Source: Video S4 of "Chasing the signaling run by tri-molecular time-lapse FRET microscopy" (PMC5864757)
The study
The authors use time-lapse FRET microscopy to follow, in living cultured cells, whether three fluorescently tagged proteins come close together after a stimulus, and compare this with what the cells do.

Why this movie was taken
It tests one three-protein combination. DU145 human prostate cells were transiently transfected with ECFP-Smad4, EGFP-Hyal-2(-sp) (a form made in the cytosol because it lacks the membrane anchor) and DsRed-monomer-WWOX, and according to the text treated with hyaluronan. ECFP is excited at 440 nm; energy can pass to EGFP and then DsRed when the proteins are within nanometres. One merged panel: bright field in grey and the corrected FRET signal (FRETc), presumably the red overlay. The authors caution that floating dead cells can give false-positive signal. Transfection is transient, so cells may differ in expression. Widefield Olympus IX81 microscope; 97 frames. The printed clock is hard to read at the start but appears to run from about 0 to 1440 min (roughly 15 min per frame). Scale bar 50 µm.

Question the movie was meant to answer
Does the FRET signal from the three tagged proteins change over time, where in the cells, and what happens to cell shape and survival?

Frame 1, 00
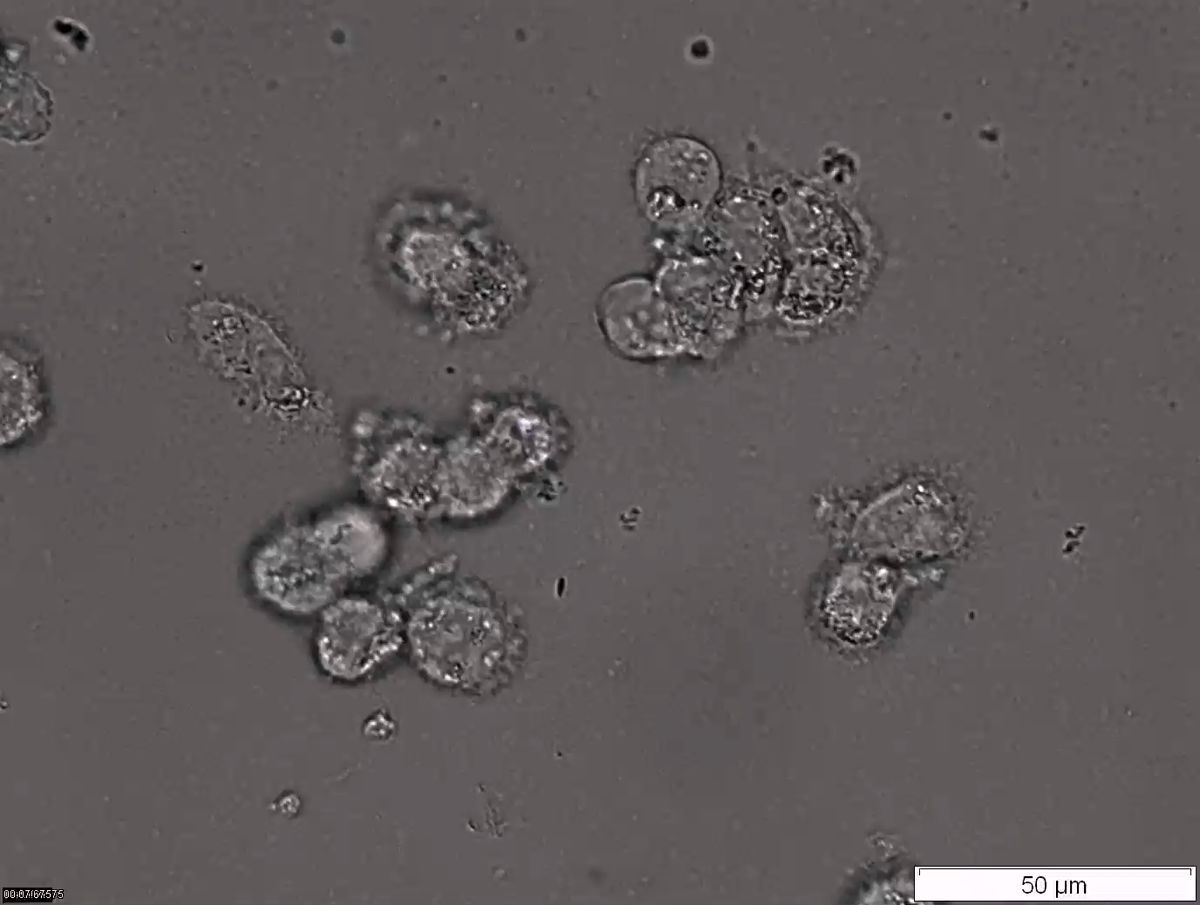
These are DU145 prostate carcinoma cells, an adherent epithelial line, made to express three tagged partners of a hyaluronan-responsive pathway. Hyal-2 is normally anchored at the cell surface, where it can bind hyaluronan. In other work from this field, it then joins the adaptor WWOX and the transcription factor Smad4, and the complex enters the nucleus to drive Smad-dependent transcription; in excess, this can kill the cell (PMC5386674). Here Hyal-2 lacks its signal peptide and is made in the cytosol, so the experiment probes whether it can still gather with Smad4 and WWOX without its usual membrane position. Energy passing from ECFP through EGFP to DsRed would report nanometre-scale proximity.

At the start no FRETc appears anywhere in the field. The three proteins may not be measurably close, too few cells may express all of them yet, or this frame may lack the signal altogether: in the companion Smad4/WWOX/p53 recording, whole time points lose FRETc and regain it at the next. This blank is therefore a weak baseline. The cells are already poorly spread: most are rounded and granular with ruffled or blebbed margins, singly or in small clusters, while one elongated cell lies flatter on the substrate. Two smooth, pale domes at the edge of the upper cluster may be large blebs or rounded cells. Recent plating, transfection stress or early injury could each explain this rounding, so later death cannot automatically be credited to the complex.

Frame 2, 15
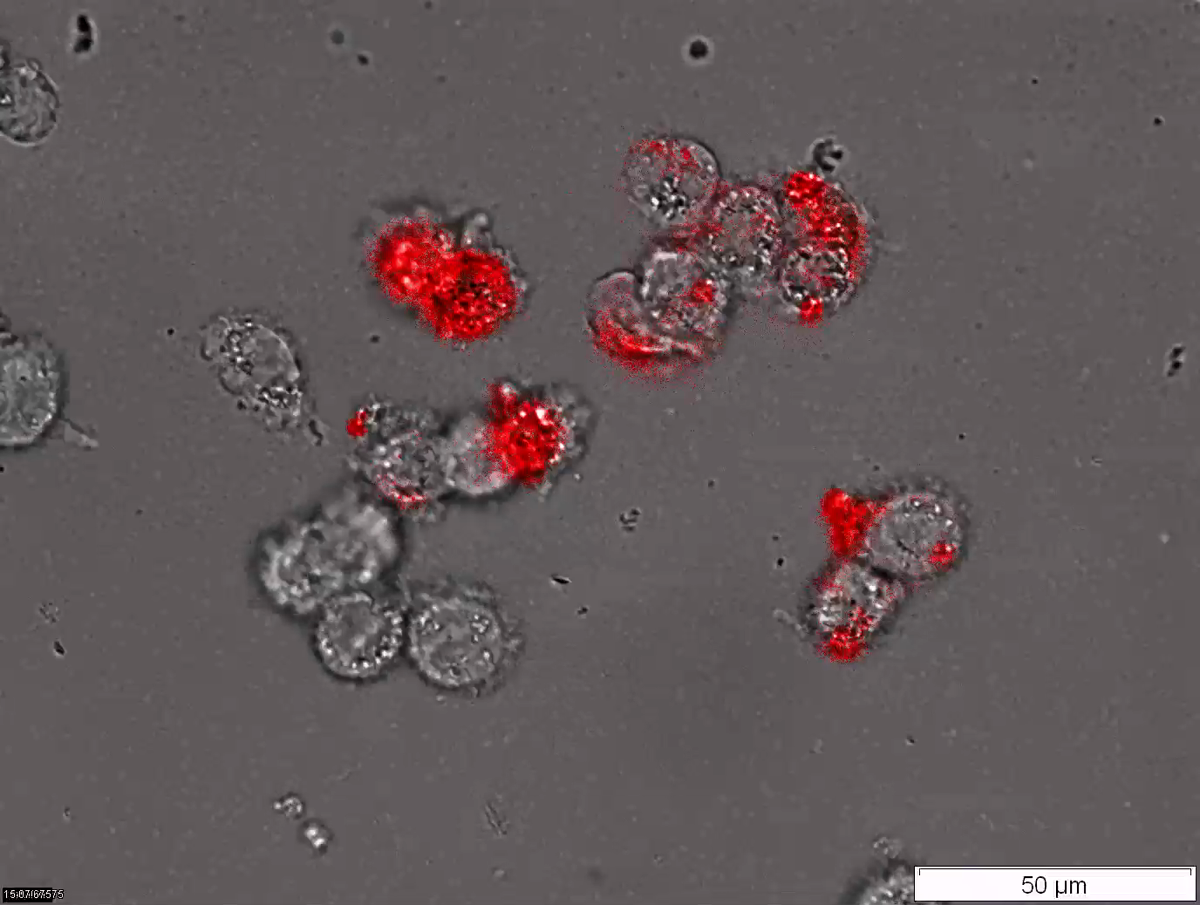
Smad4, cytosolic Hyal-2 and WWOX now appear close enough to transfer energy in a subset of cells, as if the truncated Hyal-2 can join its partners without a membrane anchor. FRETc fills much of the isolated rounded pair and one ragged cell in the middle chain, while the four cells below and the elongated cell stay negative, as uneven transient transfection would predict.

Fifteen minutes is too short to make and mature three fluorescent proteins, so they were probably already present, and either hyaluronan brought them together or the first frame carried no FRETc overlay; its blank signal is therefore a weak baseline. In the right-hand pair, signal sits in marginal clumps and blebs, leaving most of the cell body unlabelled, so nuclear entry is not evident. Shed or dying material could give false positives there.

The lower pale dome has become a FRETc-positive crescent around its neighbour, and the negative elongated cell has shortened, so shape change does not require detectable FRETc.

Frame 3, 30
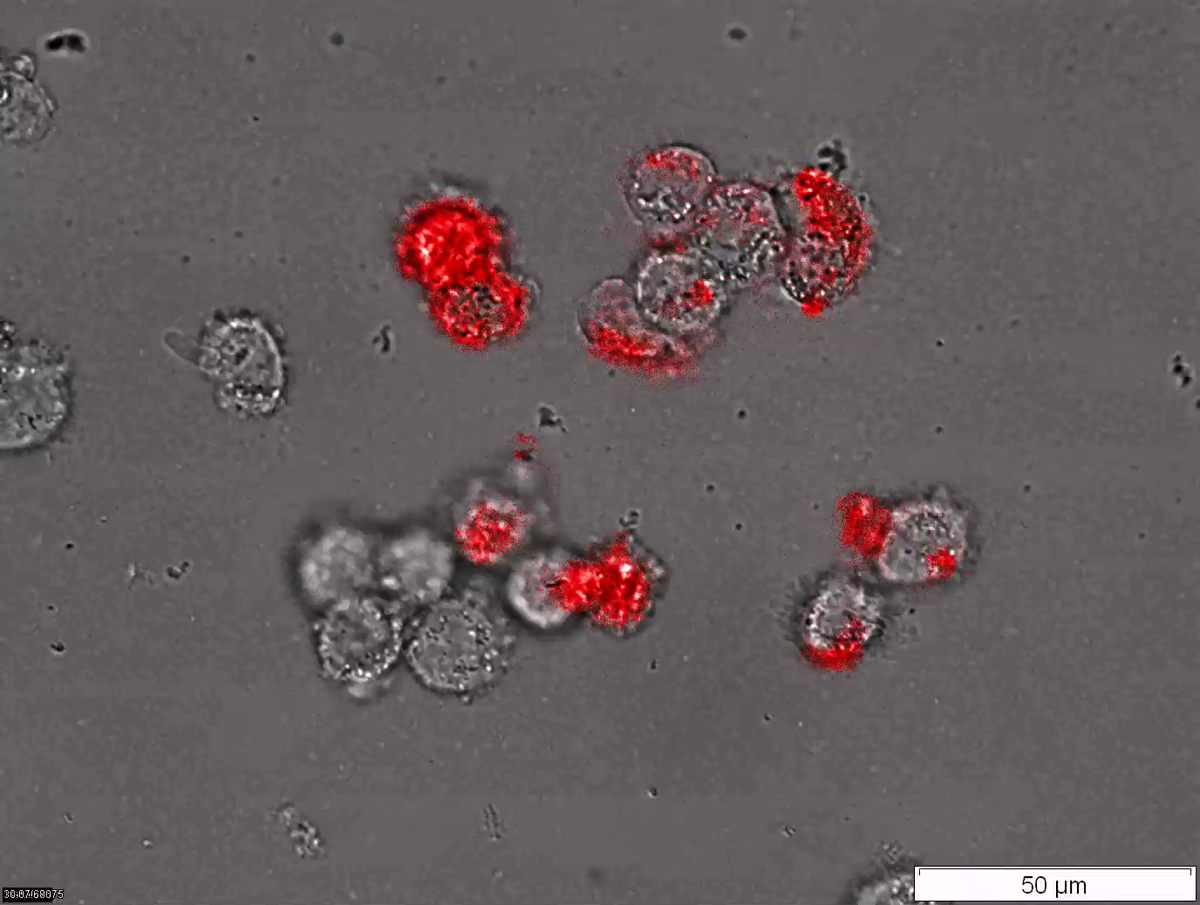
The three proteins stay close in largely the same cells, while weakly attached cells rearrange around them. FRETc keeps nearly the same pattern in the crescent cell and in the clumps of the right-hand pair. That plateau makes a missing overlay in the first frame more likely than a sudden hyaluronan response, though it cannot exclude one.

The middle chain has swung down against the four negative cells, with its ragged FRETc-positive cell still joined to its pale neighbour. Such quick, collective displacement suggests that cell-cell contacts hold better than grip on the substrate; fluid drift may help. The chain's other end cell, if I have followed it correctly, now carries FRETc across its body rather than mainly at its margin. New complex formation could do this, but so could rolling or its position out of focus.

The formerly elongated cell remains negative yet has rounded further and bears a thin protrusion on its opposite side, so it is still remodelling. No cell clearly dies.

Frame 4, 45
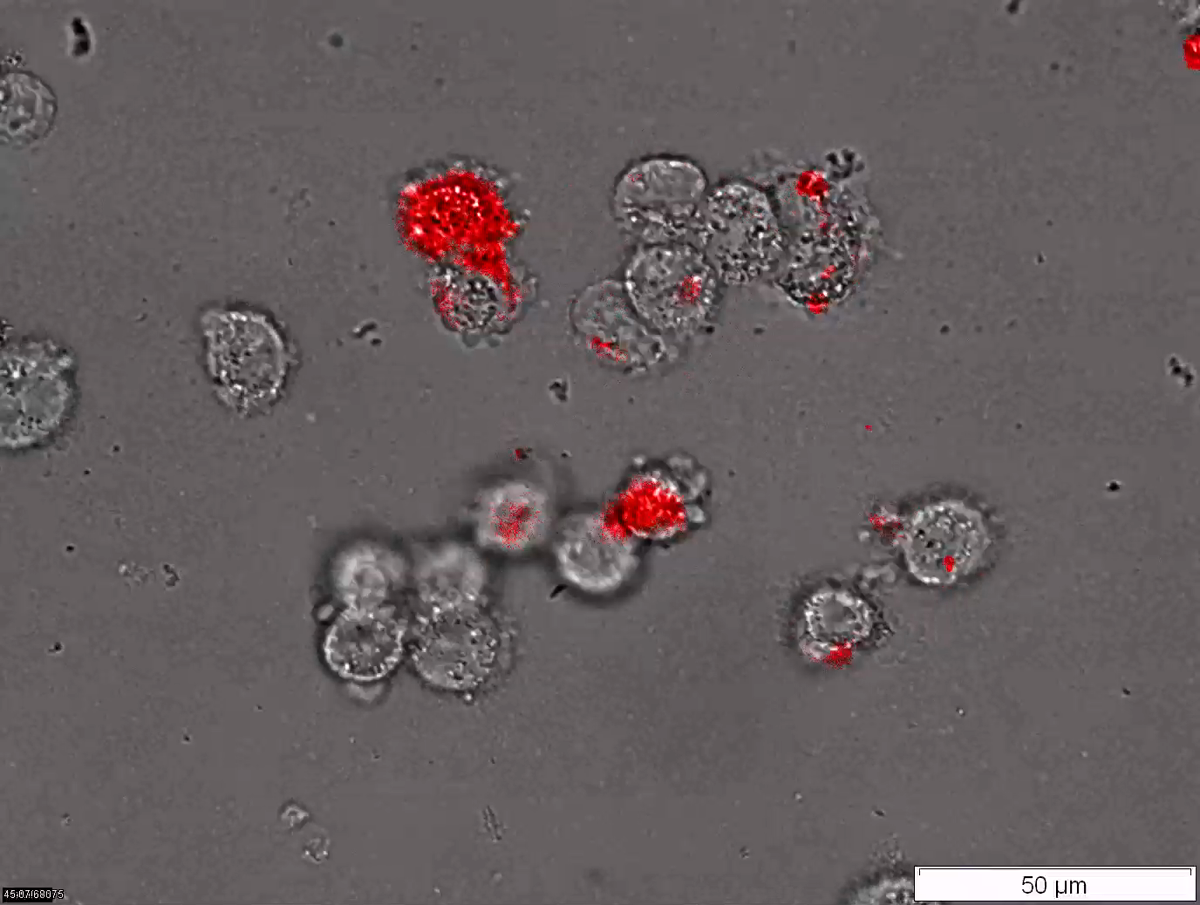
Detectable proximity among Smad4, cytosolic Hyal-2 and WWOX has dropped in most positive cells but persists in the strongest. The crescent cell and its counterpart at the far side of the upper cluster keep only small FRETc patches, although their bodies remain intact, so the loss is not simply cell loss. In the isolated pair, the upper cell stays filled while its partner retains mainly a rim. Complexes may be separating, but such a widespread drop could equally reflect bleaching, refocusing or a display threshold that hides weaker signals.

The clock-30 plateau was therefore brief, which weakens its use as evidence for a missing overlay at the start.

The ragged cell now bears distinct, largely FRETc-negative blebs beside its positive body. Blebs form where membrane detaches from the actin cortex; this may be early injury, but blebbing alone does not establish death. The negative, formerly elongated cell has withdrawn its thin protrusion, so retraction again occurs without detectable FRETc.

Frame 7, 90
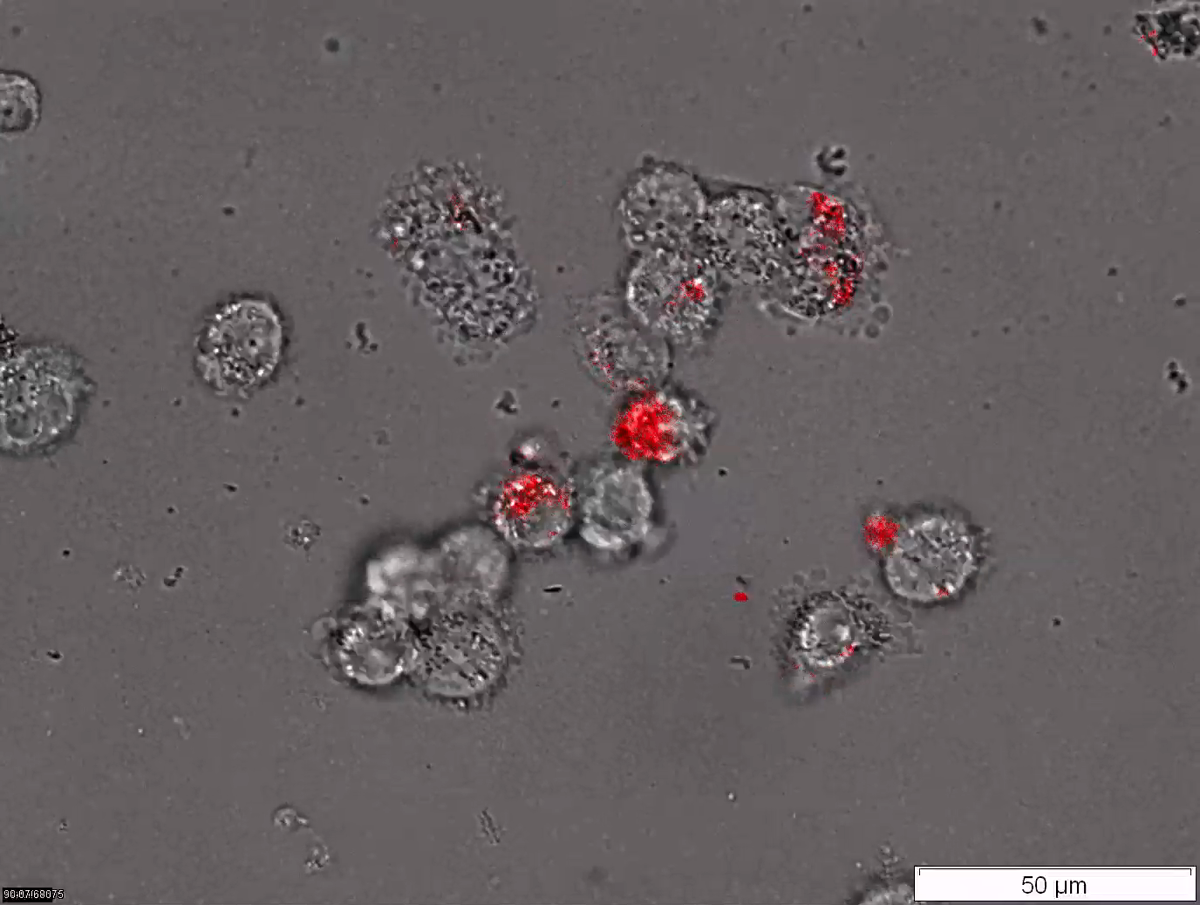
The isolated pair flattens into coarsely granular, poorly bounded bodies by clock 75 and loses nearly all detectable FRETc, a state that persists at 90. At 60 its upper cell was still filled, its partner marked mainly at the rim. Spreading would thin the cytoplasm or carry it out of focus, so complexes need not have separated. Rupture with protein leak is possible, but both granular bodies remain, so membrane failure is not shown.

The loss is also not peculiar to this pair. At 75 the FRETc-positive area falls by about three-quarters or more in the upper cluster's far cell, the raised chain and the right-hand pair together, and partly recovers there by 90. Different cells are unlikely to release their complexes and reassemble them in step, so measurement fluctuation probably dominates; the drop I noted at clock 45, reversed at 60, was probably the same. The pair and a cell at the field edge do not recover by 90, so flattening or loss of complexes may add to it there.

The ragged cell stays positive despite blebbing and now touches the upper cluster, bridging the two groups. The four negative cells remain rounded and intact, with no clear lysis.

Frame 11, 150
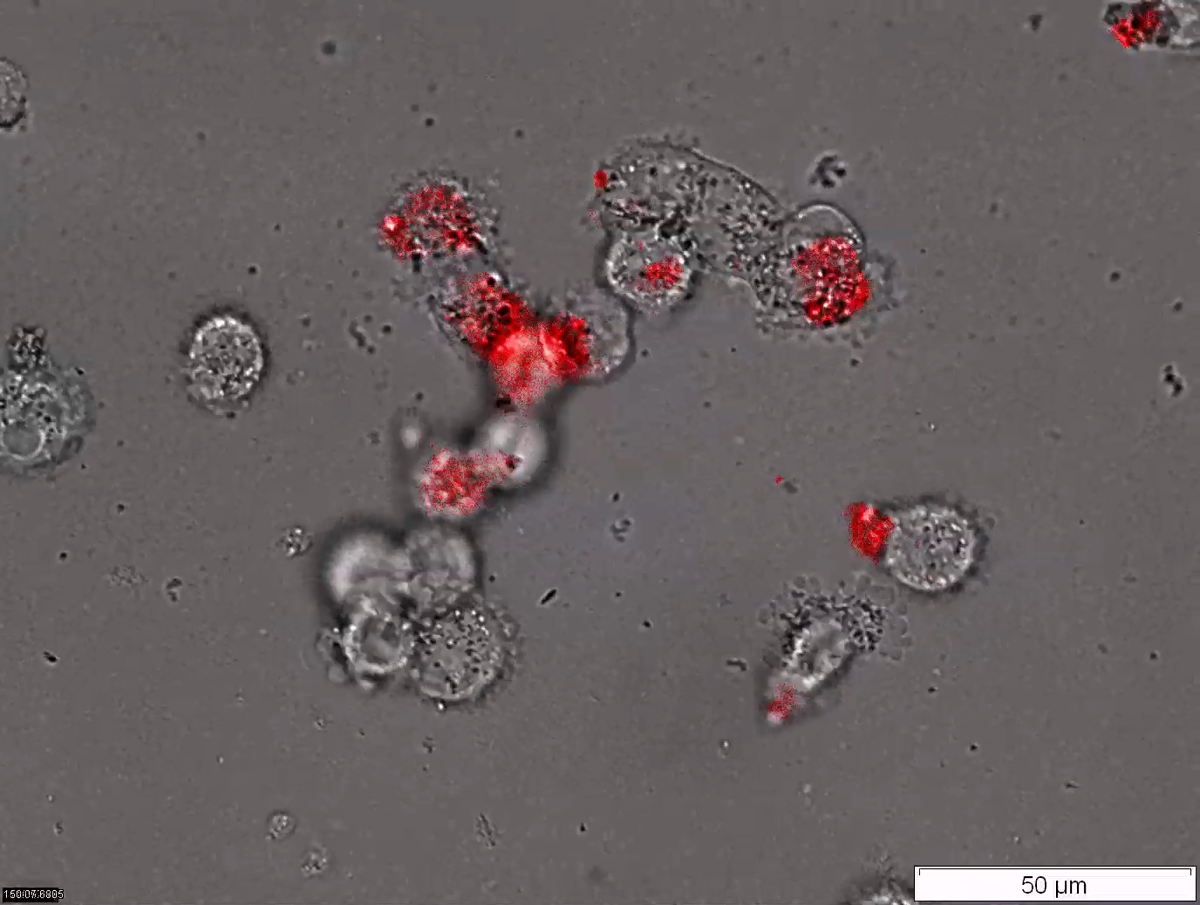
The isolated pair regains FRETc, so its cells have kept Smad4, cytosolic Hyal-2 and WWOX through the loss. The upper cell recovers progressively from clock 105; its partner shows mainly a marginal trace until a sharp rise at 150. The field-edge cell recovers too. Probably the flattened cells had their signal diluted or out of focus, and the proteins are detectably close again as the bodies re-form. New synthesis may contribute. The simultaneous jump at 150, also seen in the upper cluster's far cell and the right-hand pair, is partly measurement fluctuation.

The ragged cell has drawn toward the pair and touches it at 150, linking it to the cluster. Light from this raised, out-of-focus cell may exaggerate FRETc at that junction, so protein transfer cannot be inferred.

Two largely negative cells of the upper cluster have spread into one smooth-edged sheet, so adhesion is improving there. The lower cell of the right-hand pair has elongated, with weak FRETc at its tapered tip. No cell clearly dies.

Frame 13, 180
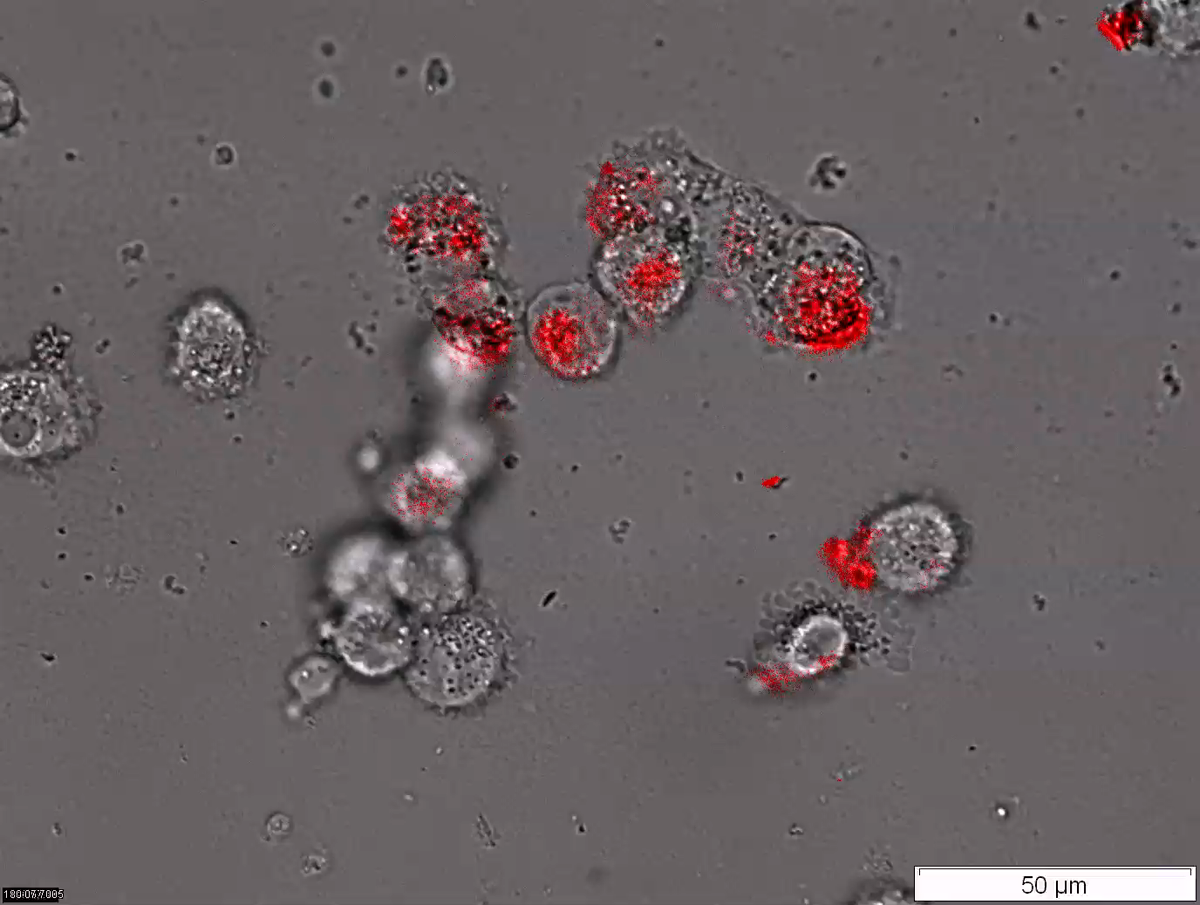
Smad4, cytosolic Hyal-2 and WWOX become detectably close in more of the upper cluster. One cell of the spread sheet, marked only at its edge at 150, gains FRETc stepwise across its body, and its rounded neighbour's patch enlarges. FRETc-positive area outside the raised chain grows by about a third over these 30 minutes, and the far cell and right-hand pair share in it, so assembly or protein accumulation cannot be told from a general rise in sensitivity. The sheet stays spread, but the outer cell's margin turns ruffled, so its edge is actively remodelling while adhesion holds.

The contact linking the isolated pair to the cluster breaks by 165. The cell on the cluster side rounds up, keeping FRETc off-centre within its body, while the ragged cell stays bright until it blurs and loses most signal at 180. That favours focus over complex separation.

A FRETc-negative cell among the four extends a slender process that becomes beaded, probably a bleb, so surface instability again occurs without detectable FRETc. Signal on a small cell-free fragment confirms that FRETc alone cannot establish complexes in living cells.

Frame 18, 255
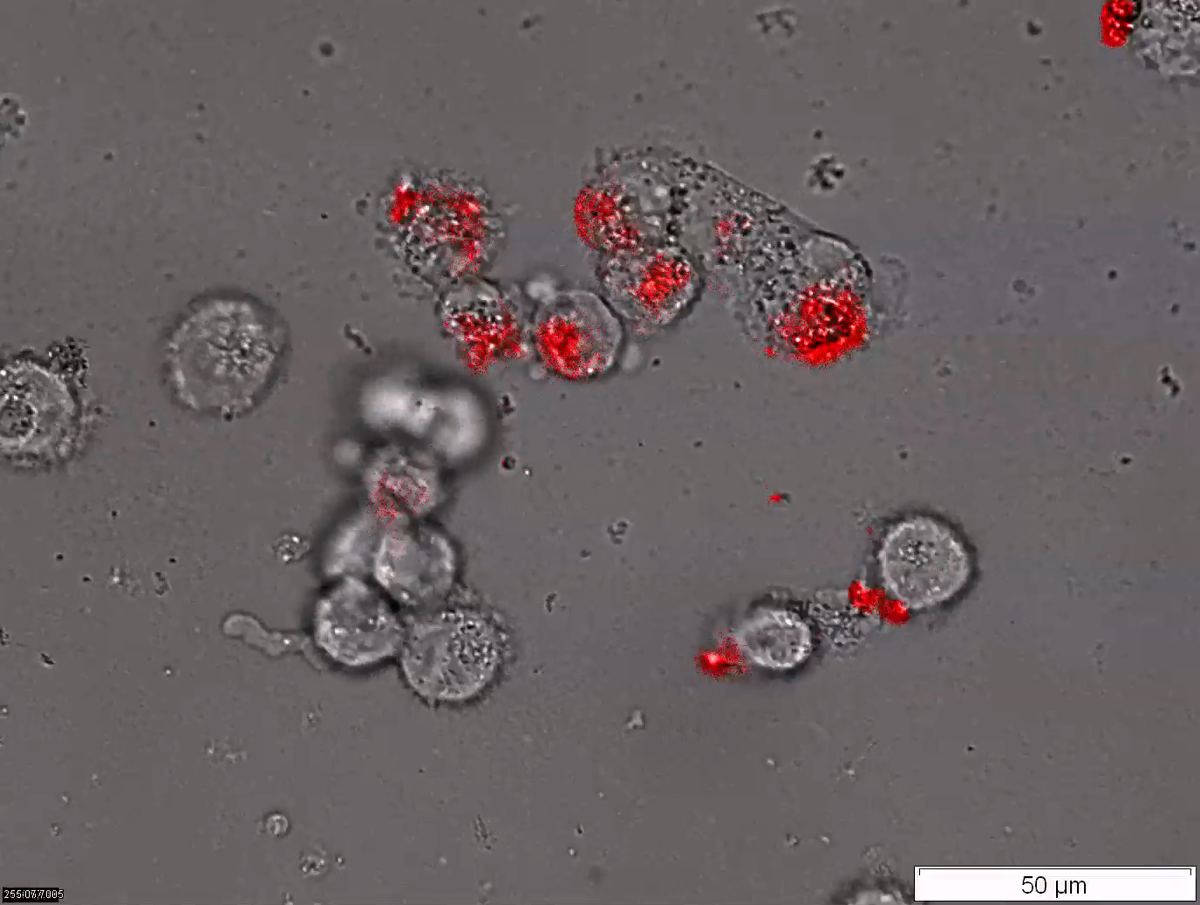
Smad4, cytosolic Hyal-2 and WWOX stay detectably close in the same upper-cluster cells, where FRETc keeps its off-centre positions. Small clear blebs appear beside one rounded positive cell from about 225, suggesting local detachment of membrane from cortex, but its body stays intact and no cell clearly dies.

The raised chain lets go of the isolated pair by 210 and folds toward the four cells. Its weakly positive member nearly loses FRETc at 225, then regains it as it sharpens by 255, which again favours focus over complexes separating and re-forming.

The right-hand lower cell shortens against its partner by 225, then elongates away again, carrying signal at its far tip; this could be motility or recoil along an attachment. Both bodies remain mostly negative, giving no evidence of nuclear entry.

The isolated negative cell steadily broadens, by re-spreading or swelling. Among the four, the beaded process shrinks, then extends into a long, club-ended one, so vigorous surface remodelling still needs no detectable FRETc.

